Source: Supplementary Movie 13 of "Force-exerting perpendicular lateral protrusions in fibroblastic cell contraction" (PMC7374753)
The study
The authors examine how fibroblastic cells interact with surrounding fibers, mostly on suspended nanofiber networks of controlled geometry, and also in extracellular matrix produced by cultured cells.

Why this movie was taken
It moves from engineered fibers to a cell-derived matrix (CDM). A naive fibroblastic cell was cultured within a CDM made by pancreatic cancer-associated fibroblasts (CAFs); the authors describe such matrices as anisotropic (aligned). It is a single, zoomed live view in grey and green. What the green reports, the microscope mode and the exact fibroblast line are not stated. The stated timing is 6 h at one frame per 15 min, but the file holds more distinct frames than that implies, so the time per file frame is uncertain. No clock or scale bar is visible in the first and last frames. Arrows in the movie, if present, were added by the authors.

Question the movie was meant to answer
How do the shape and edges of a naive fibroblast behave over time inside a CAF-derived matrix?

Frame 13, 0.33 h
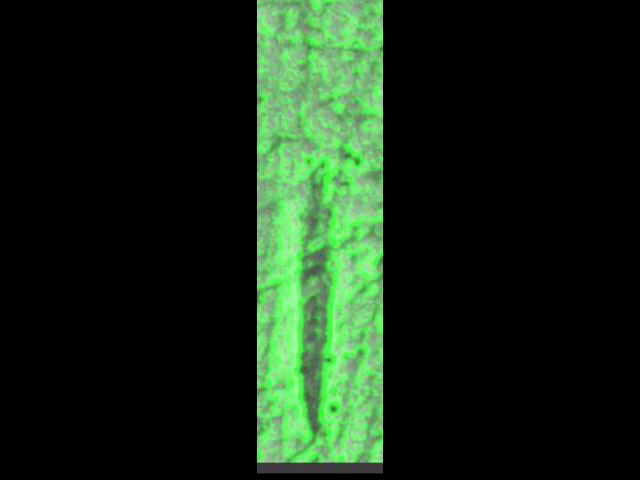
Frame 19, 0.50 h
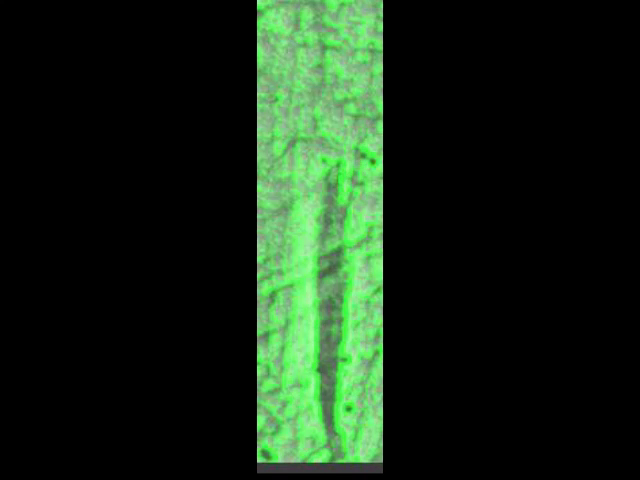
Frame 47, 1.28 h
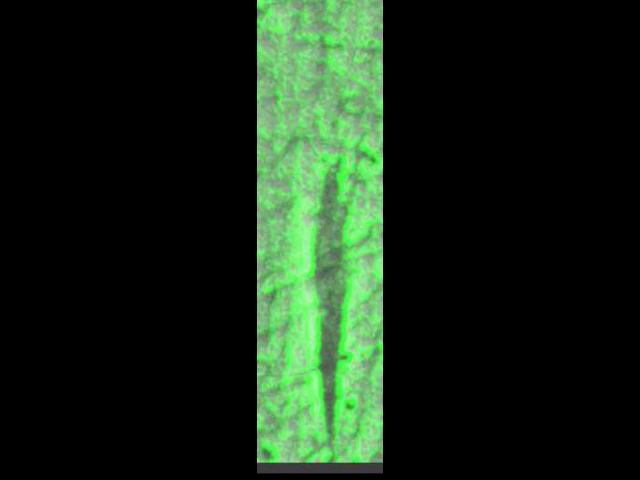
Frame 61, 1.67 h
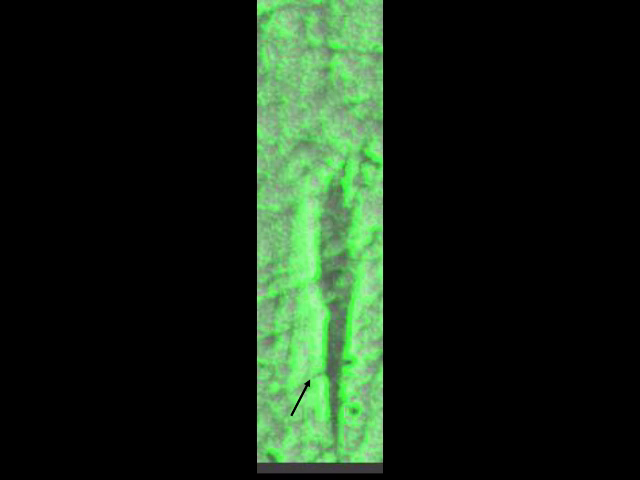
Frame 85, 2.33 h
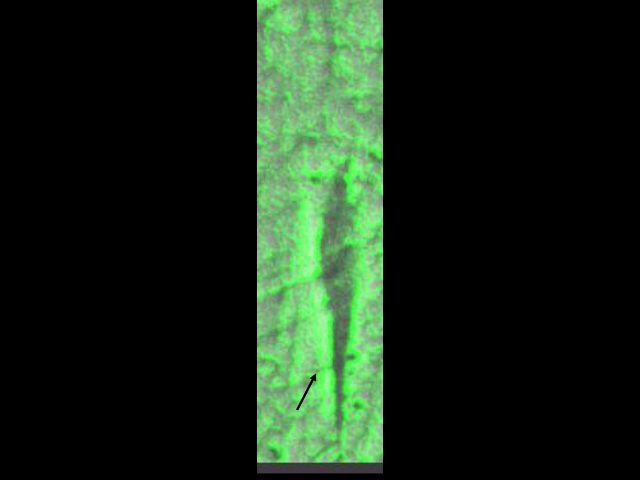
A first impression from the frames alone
An arrowed 'lateral protrusion' behaves like a fixed matrix strand uncovered as the flank retreats. Seen: part of the line lies in the matrix at 0.33 h. It is exposed as the flank moves inward, never shows an advancing tip, runs on into a darker strand, and stays on the same course after the rear has passed (from 4.11 h to the end). Inference: much of this structure is matrix gripped by the cell, perhaps with a small membrane base that flares and slims. This matters because an exposed strand and an outgrowing protrusion look the same in a single frame, so scoring protrusions in unlabelled matrix could overcount them.

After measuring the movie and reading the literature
Arrowed cell protrusion mostly follows a fixed strand
In a movie of one fibroblast in matrix made by tumour fibroblasts, two of three sites arrowed as sideways protrusions lie on lines that were partly there before the cell edge moved and stay after the cell leaves, so they may be matrix strands rather than new outgrowths.

A fibroblast migrating in matrix laid down by pancreatic CAFs carries black arrows marking "lateral protrusions coming out of the cell body". Does the first arrowed line behave like an outgrowth?

What speaks against a simple strand comes first. The line's outer part and its inner part cannot be shown to join: the link is not above background texture in any period tested, before or after the cell leaves. By eye they form one line from about frame 43. There is also no label, so matrix and membrane cannot be told apart.

What is seen: the outer part is already present before the flank retreats and remains at the end. It persists as ordinary neighbouring matrix does (0.86 against a median of 0.87), and it shifts with the surrounding matrix. While the left flank withdrew about 14 px, the inner line kept its course within a few pixels and was exposed at its base; no advancing tip is visible. After the rear has passed, the inner line remains (p 0.005 in one test, 0.07 in a stricter one). A continuation to a dark bead on the far side is only suggestive.

The other two arrows serve as comparisons. The third sits on an oblique strand that plainly crosses the cell from frame 1 and stays to the end (0.90). The second changes shape between images and is not preserved (0.15), as a real protrusion should. In Movie 14 the arrowed swirl also changes. So 2 of 3 arrowed sites in one cell lie on persistent lines, and only one of those is clear.

I put a matrix strand at about 60%. The main rival is a retraction fibre, alone or joined to an older strand: it too is uncovered by a withdrawing edge, and labelled CAF membrane tracks stay for days and resemble collagen fibres in diameter (PMC10431708). Growth between images cannot be excluded. That the cell grips the strand is untested.

The paper does not raise this. It offers Supplementary Fig. 5 and Movies 13-14 as strong evidence for protrusions in CAF matrix and says these need no pre-existing fibres. Its printed figure crops the second, dynamic site, so that example survives, and its counts in Fig. 5 come from nanofibres. What remains is a modest caution about two arrows in one movie: check before and after the cell passes before scoring a lateral line in unlabelled matrix. Membrane label with labelled fibronectin would settle it.

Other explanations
1. Retraction fibre or membrane track spun out as the flank withdrew, alone or joined to an older strand (composite), about 30%. For: exposed at the base, no advancing tip, stays behind; the unmeasurable join; labelled CAF tracks stay for days (PMC10431708). Against: the outer part is present in frame 1 where the cell was not during the movie. Decisive test (membrane label) cannot be run.
2. True 3D-PLP or twine that grew along the strand, about 8%. For: authors' arrow; images about 10-15 min apart, while twines engage in 1-2 s (Movie 9 legend), so fast growth could be missed. Against: constant course; stays without the cell.
3. Optical edge effect, about 2%. Against: remains when cell and halo are gone.

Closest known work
Nearest: PMC10431708 (opened in passages): labelled CAFs leave membrane tracks from retraction fibres, stable for days, similar in diameter to collagen fibres, also along paths in collagen. Same: a thin line remains after the cell leaves. Differs: labelled membrane trailing the rear; here a lateral line, its outer part older than the retreat.
PMC7374753 (source, opened): same cell, lines read as protrusions.
PMC2764386 (opened in passages): fibroblast protrusions and collagen fibrils imaged in parallel, fibrils by confocal reflection, fibres displaced. Differs: collagen gel, no claim about miscounted protrusions.
PMC3741624 (abstract only): stem cells pull on fibronectin fibrils. PMC9786993 (abstract only): retraction fibres left behind by migrating cells.
Left as new: only the re-reading of two arrows in this one movie.

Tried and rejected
Continuity of outer strand and inner line: line test negative at all periods tested. Far-side crossing: p 0.055 and 0.57 for the far part. Strand creeping toward the cell: withdrawn, all matrix patches shift alike. Right-side matrix recoil: the right patch shifts 2 px more than its earlier 4 px by late frames (3 px); too small, with match 0.75, to claim force. Automatic edge finding first caught the black arrows and was redone. First positive control on the third strand used wrong coordinates, corrected in a check. Tracking a patch round the kink gave 6 px, biased by the halo, not used. The ridge z-scores of a check rest on few offsets and are replaced by; the 56-66 px segment there was also near background early (z 0.5-2.6). Membrane versus matrix: no label, cannot be run. Searches found no paper making this point; open-access only.

